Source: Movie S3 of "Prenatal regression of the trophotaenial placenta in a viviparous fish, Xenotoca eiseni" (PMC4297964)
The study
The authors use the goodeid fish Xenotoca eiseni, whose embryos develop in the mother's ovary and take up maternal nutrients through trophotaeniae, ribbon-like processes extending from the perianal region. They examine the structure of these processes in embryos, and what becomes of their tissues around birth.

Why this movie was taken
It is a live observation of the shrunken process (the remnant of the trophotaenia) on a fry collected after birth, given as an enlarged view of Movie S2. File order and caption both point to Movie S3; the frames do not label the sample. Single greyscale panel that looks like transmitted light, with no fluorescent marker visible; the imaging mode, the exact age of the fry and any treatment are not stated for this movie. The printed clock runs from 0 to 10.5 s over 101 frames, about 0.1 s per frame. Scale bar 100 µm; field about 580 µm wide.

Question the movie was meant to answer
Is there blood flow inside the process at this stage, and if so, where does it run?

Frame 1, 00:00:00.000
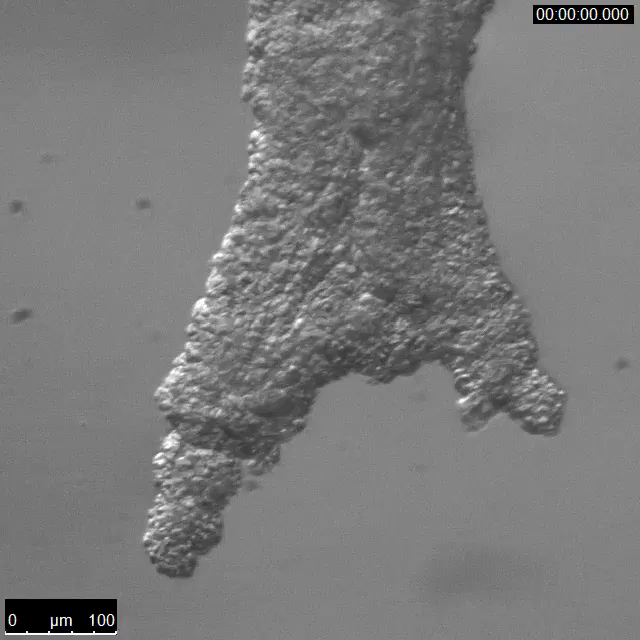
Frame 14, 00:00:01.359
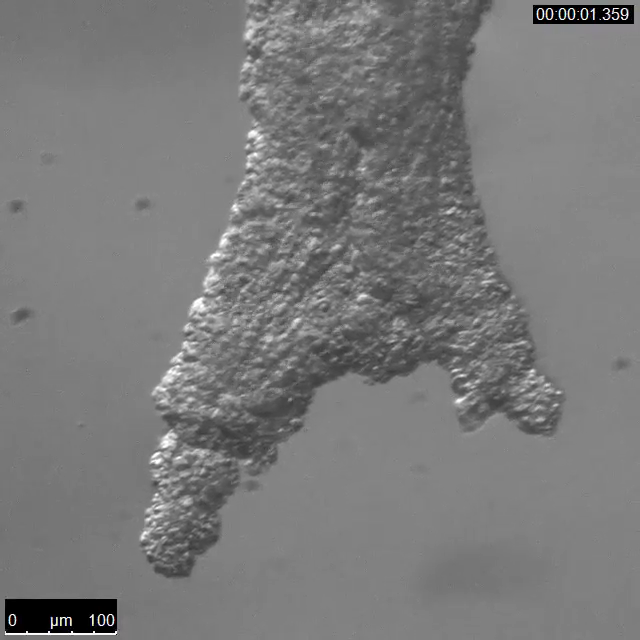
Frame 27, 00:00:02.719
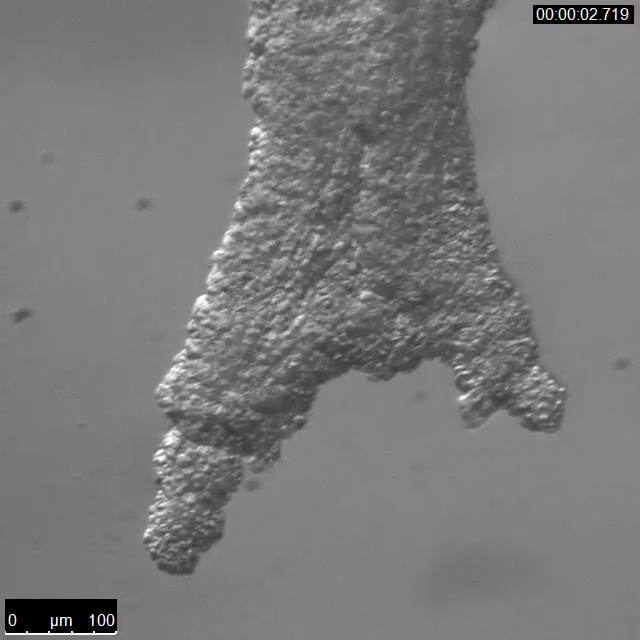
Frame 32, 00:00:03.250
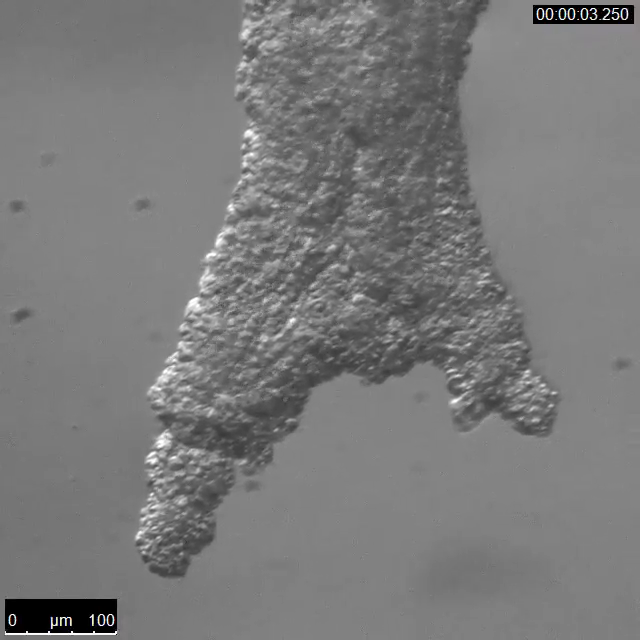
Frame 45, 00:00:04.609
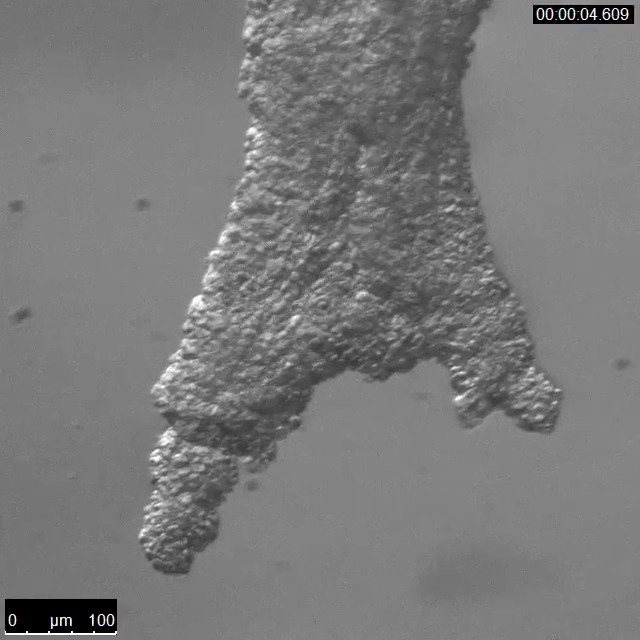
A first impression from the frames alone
Resolvable circulation stops short of the ends of the remnant. The notes place the turning loops 30 to 45 µm short of the pinch, and neither the shorter stub nor the far segment shows comparable moving grain. Both ends still carry a coherent cobbled epithelium. Perfusion may withdraw before the tissue is lost, so that unperfused ends regress first, or these ends may never have had vessels. One time point cannot separate these, and slow or deep flow could be missed.

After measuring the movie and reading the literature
Slow movement, likely blood, passes the pinch
In one movie of one newborn fish's shrinking placenta-like ribbon, brisk blood flow turns back before the tips, but slow movement that is probably blood continues just past the pinch of one stub and along a thin branch towards the other, so the ends are not shown to be cut off from blood.

What cannot be tested comes first. The movie has no tracer, no vessel stain and no later time point, and the embryo movie does not show readable tips. Whether perfusion withdraws before tissue is lost is therefore untested. Everything below concerns one remnant in one movie.

The remnant of a trophotaenia in a newborn Xenotoca eiseni still carries blood. I registered frames 1-64 to the tissue and mapped what still changed. Two trunks and a knot of turning loops stand out. The loops end at y=404, about 20-35 µm short of the pinch. Change in the loops is about six times that in either of the two stubs. So brisk flow does turn back before the ends, as the authors' caption, "turned edge", says.

The claim that the ends show no comparable movement holds only for brisk flow. At longer lags two thin lines appear. One heads for the shorter stub, is present in four of four epochs, and carries a feature drifting outward at about 2 µm/s. It fades about 50 µm before the neck. The other leads from the loops to the pinch and reappears beyond it in at least three of four epochs. On its near side one dark, cell-sized feature moved 26 µm back towards the loops. No single feature was followed across the pinch.

The movement beyond the pinch is strongest early and after a twitch, so I tested for parallax. With body pose regressed out, 27 % of pixels there still exceed the noise limit in frames 1-64 and 36 % in frames 81-101, against 0.1-0.4 % on the flanks. Frames in the same pose but far apart in time differ about twice as much there as on the flanks. Against this, frames 44-64 are nearly silent there, and in frames 81-101 the other slow lines are less distinct.

The last 80-90 µm of the longer stub and the shorter stub itself are silent. A spike-in of the branch's flow is seen at half contrast but missed at a quarter, so deep or faint flow remains possible.

The paper's section of another regressed process has blood cells in a vessel about 50 µm from the tip, which speaks against generally vessel-free ends.

The simplest reading is a brisk turn with sluggish side capillaries beyond it. That the grains are blood cells is an inference. Low, variable and bidirectional flow is known in zebrafish vessels about to be pruned. Anaesthesia on ice could also slow these channels.

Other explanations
1. Perfusion withdraws ahead of tissue loss (the reader's idea), about 15 %. For: brisk flow stops short in 2 of 2 stubs; distal movement is weak, in one case directed back. Against: 1 clip of 10.5 s has no order in time; movement remains past the pinch; filled vessels near a tip in Fig 2c.
2. The ends never had vessels, about 5 % for the far stub just past the pinch (movement there), open for its last 80-90 µm and for the shorter stub. S1 cannot show prenatal tips.
3. Parallax or registration residue imitates the movement beyond the pinch, now about 10 % for that part. For: strongest in the first epoch and after the twitch; pose explains half the variance, as on flanks. Against: excess remains after pose is removed and between same-pose frames. It does not explain the 26 µm track.
4. Dust, under 5 %: known specks make horizontal smears in the tissue frame, unlike these oblique lines.
5. Deep or faint flow missed in the silent tips: not excluded, the spike-in is lost at a quarter contrast.

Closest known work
Nearest: PMC3419171 (opened, passages): zebrafish midbrain segments about to be pruned have low, variable, often bidirectional flow that falls before pruning. Same: sluggish side segments beside brisk ones. Differs: fates followed over days; here one clip, no fate.
PMC3795766 (opened, passages): flow through an eye vessel weakens before it regresses; cites loss of perfusion preceding regression. Differs: vessel pruning, not loss of an organ.
PMC11020335 (opened, passages): tadpole gill vessels become sparse as filaments shrink. Differs: histology, no live flow.
PMC6426756 (opened, passages): tadpole tail review, nothing on flow limits found.
PMC8278012 (opened, passages): X. eiseni uptake, nothing on vessel regression.
PMC4297964 (opened): the source.
Left as new: only the description, in one remnant, of slow movement past the brisk turn. Source reference 25 (Skiffia bilineata vessels) did not appear in my searches and was not read.

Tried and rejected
Lag-1 maps alone make the far stub look almost empty; longer lags show the slow lines. Lag-8 gradient-normalised maps are swamped by registration residue. Trunk speed by cross-correlation: peak at zero shift, no speed given. S2 with regional registration: residue follows texture. Frames 65-80 left out, the animal moves by up to about 100 px. A hot spot near (525,388) in the shorter stub is in 1 of 4 epochs and not counted. The spot at (474,321), considered at first as the branch's continuation, is dropped as seam and pose.

